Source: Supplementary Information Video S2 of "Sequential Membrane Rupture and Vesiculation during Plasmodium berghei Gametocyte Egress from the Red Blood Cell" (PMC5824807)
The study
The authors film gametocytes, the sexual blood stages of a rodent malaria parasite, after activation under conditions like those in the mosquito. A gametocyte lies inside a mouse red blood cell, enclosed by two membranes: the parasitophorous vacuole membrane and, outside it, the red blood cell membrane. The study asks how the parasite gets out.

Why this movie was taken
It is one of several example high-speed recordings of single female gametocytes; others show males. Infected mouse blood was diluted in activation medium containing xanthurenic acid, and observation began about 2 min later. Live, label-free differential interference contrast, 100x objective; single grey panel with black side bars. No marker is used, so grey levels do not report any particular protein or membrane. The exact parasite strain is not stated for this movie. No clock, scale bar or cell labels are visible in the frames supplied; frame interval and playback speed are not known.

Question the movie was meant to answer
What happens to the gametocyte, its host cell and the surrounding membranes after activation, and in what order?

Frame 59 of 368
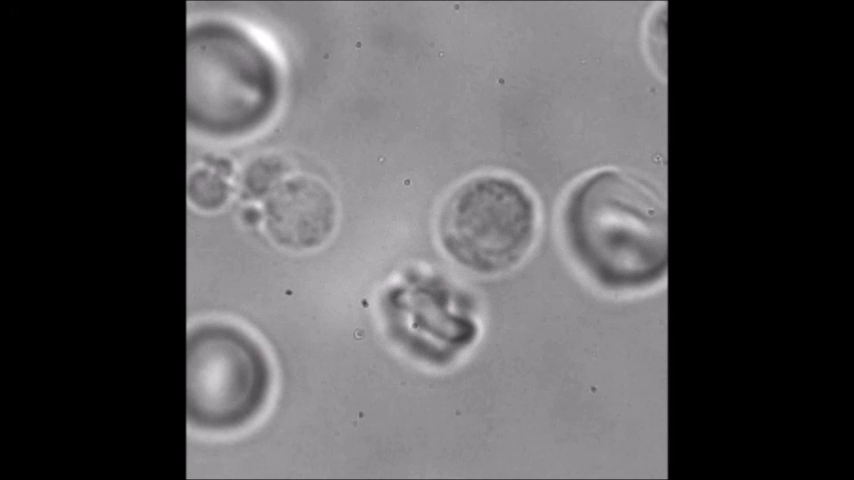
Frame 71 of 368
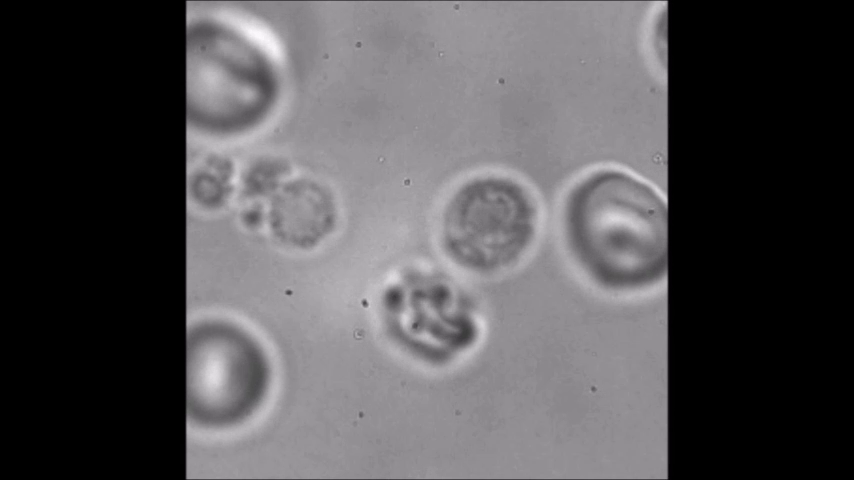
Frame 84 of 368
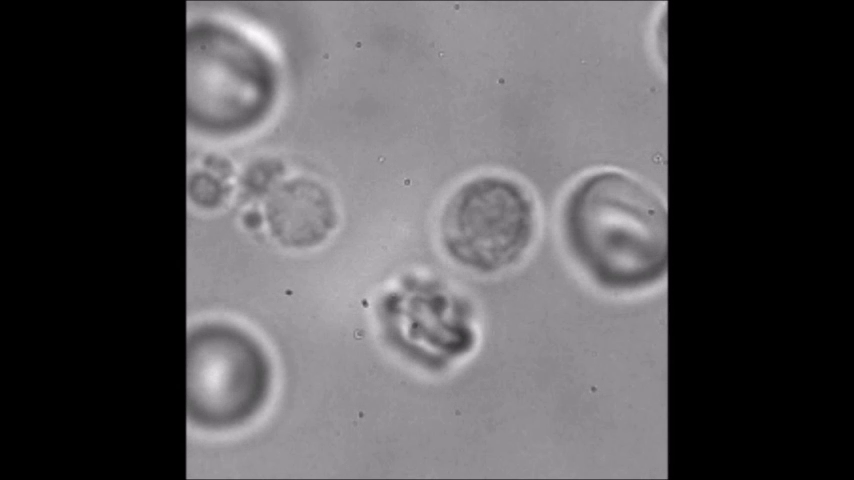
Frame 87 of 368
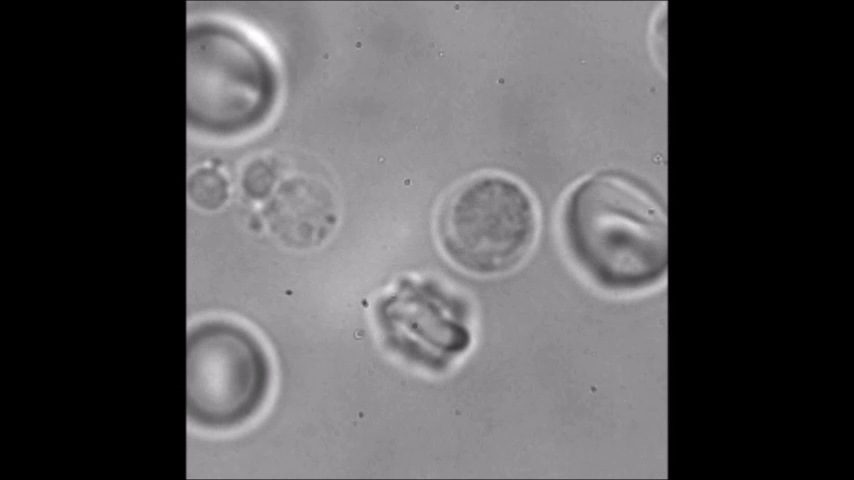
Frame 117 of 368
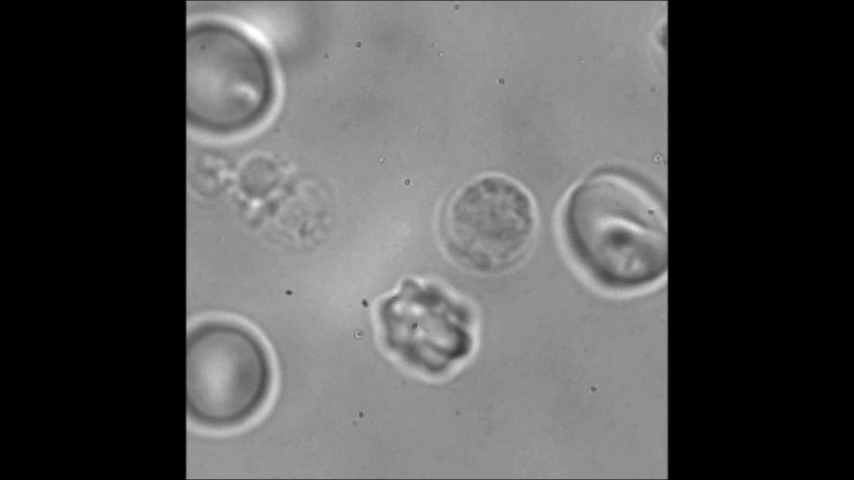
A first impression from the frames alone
The future separation site looks distinct long before the band detaches. Seen: the parasite-plus-margin profile is not circular early on. A granular lower zone is present by 59-84 and a dark elongated patch lies there at 105-117, at the place where the band stands out at 157-158. What remains afterwards is a sphere. Inference: the curled body may derive from a pre-existing compartment (a pocket of vacuole or host cytoplasm, an osmiophilic body-rich zone, or a parasite lobe later shed as a residual body), so the breaking site may be prepared in advance. Focus changes make the early appearance uncertain.

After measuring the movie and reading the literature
Early lower patch: already reported vacuole-membrane vesicles
In this one cell, dark granules lie beside the parasite from the start of the film, where a dark band later stands out, and the source paper already marks this spot as fragments of the ruptured vacuole membrane.

This rests on one cell without markers: what the bodies are made of cannot be tested here.

A female malaria gametocyte sits off-centre in a swollen red cell. The reader saw that the lower margin, where a dark band later stands apart, already looks granular, and asked whether the breaking site is prepared in advance.

The observation holds and starts earlier than claimed. A neighbouring red cell used as a focus gauge shows that frames 59-86 and 118-138 are off focus, so the reader's first window is poor. In the remaining frames two dark bodies sit at the same place from the start. Without preset windows, one is found in 123 of 123 frames and the other in about 120 of 123. In the defocused frames 118-139 the second is found in only 1 of 22. The zone resembles the later band (correlation 0.81-0.92 at frames 5-53, 0.65-0.86 at other focused times to 147). It neither darkens nor grows beyond focus-related variation. By frame 152 its texture has changed, as the bodies resolve into a band.

They are probably outside the parasite. A circle fitted to the free parasite margin has radius 39-40 px before and 38 px after separation, with the bodies beyond it. A brighter line parts them from the parasite, but early on in only two of three sectors. They lie inside an intact host ring.

The paper gives the ordinary answer. Figure 1e,f marks this margin at 0.00 and 3.73 s, with the legend 'The PVM is already vesiculated inside the RBCM'. Labelled and electron-microscope vesicles in other cells support that. One figure cuts the other way: in Fig. 3d, lower panel, which the authors compare with this movie, the pole opposite the gamete holds a body labelled for host membrane. The late band may therefore be mixed, and I lowered my estimate to 75%.

A prepared breaking site at this spot is not supported: the gamete leaves on the other side, and the text places the pore opposite the vesicles.

Of three other females, one (S3) shows a comparable body opposite the exit; S1 looks empty and S4a shows none I could follow. Males were not opened.

One small residue: the text says vesicles move freely, yet these hold their angle for about 170 frames. Crowding explains that as well as tethering. The finding is real, already in the source paper, and of low interest.

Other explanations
(a) Host-membrane fold or vesicle, alone or mixed, about 9%. For: Fig. 3d lower panel; likely after frame 223 when the ghost collapses. Against: early bodies lie inside an intact host ring. (b) Residual host cytoplasm, about 7%. For: in the crescent. Against: two discrete bodies beside a pale crescent. (c) Material secreted into a swollen, still closed vacuole, about 4%. For: Fig. 6b shows an extended PVM with SOP12 label around the parasite. Against: authors' reading of this cell. (d) Parasite lobe shed as residual body, about 4%. For: boundary line incomplete early. Against: circle radius nearly unchanged with bodies outside it. (e) Focus or compression artefact, about 1%: matched frames contradict it. Separately, the claim that the host breaking site is prepared at this spot: under 3%, since the gamete leaves on the other side and the paper puts the pore opposite the vesicles in this cell.

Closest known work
PMC5824807 (opened; source): nearest. Same cell, place and early presence, read as PVM vesicles. Left as new: only a frame-by-frame track showing that the bodies hold position, where the text says vesicles move freely. PMC5104695 (opened, passages): MTRAP needed for PVM disruption in gamete egress; genetics, not this morphology. PMC4948853, PMC7349110, PMC3342164 (openings only): osmiophilic bodies or egress proteins; not checked for a fixed site. The source cites P. falciparum TEM with retracted PVM and later flattened vesicles in the RBCM (original not opened).

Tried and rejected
Lower-sector edge radius as a non-circularity test: it locks on to the host ring (about 56 px). Frames 59-86 and 118-139 rejected for defocus. Patch tracking in preset windows repeated without them. Darkening or enlargement before separation sought, not found. First averages and first S3 crop missed the site and were redone (checks then 14; 27 then 34).

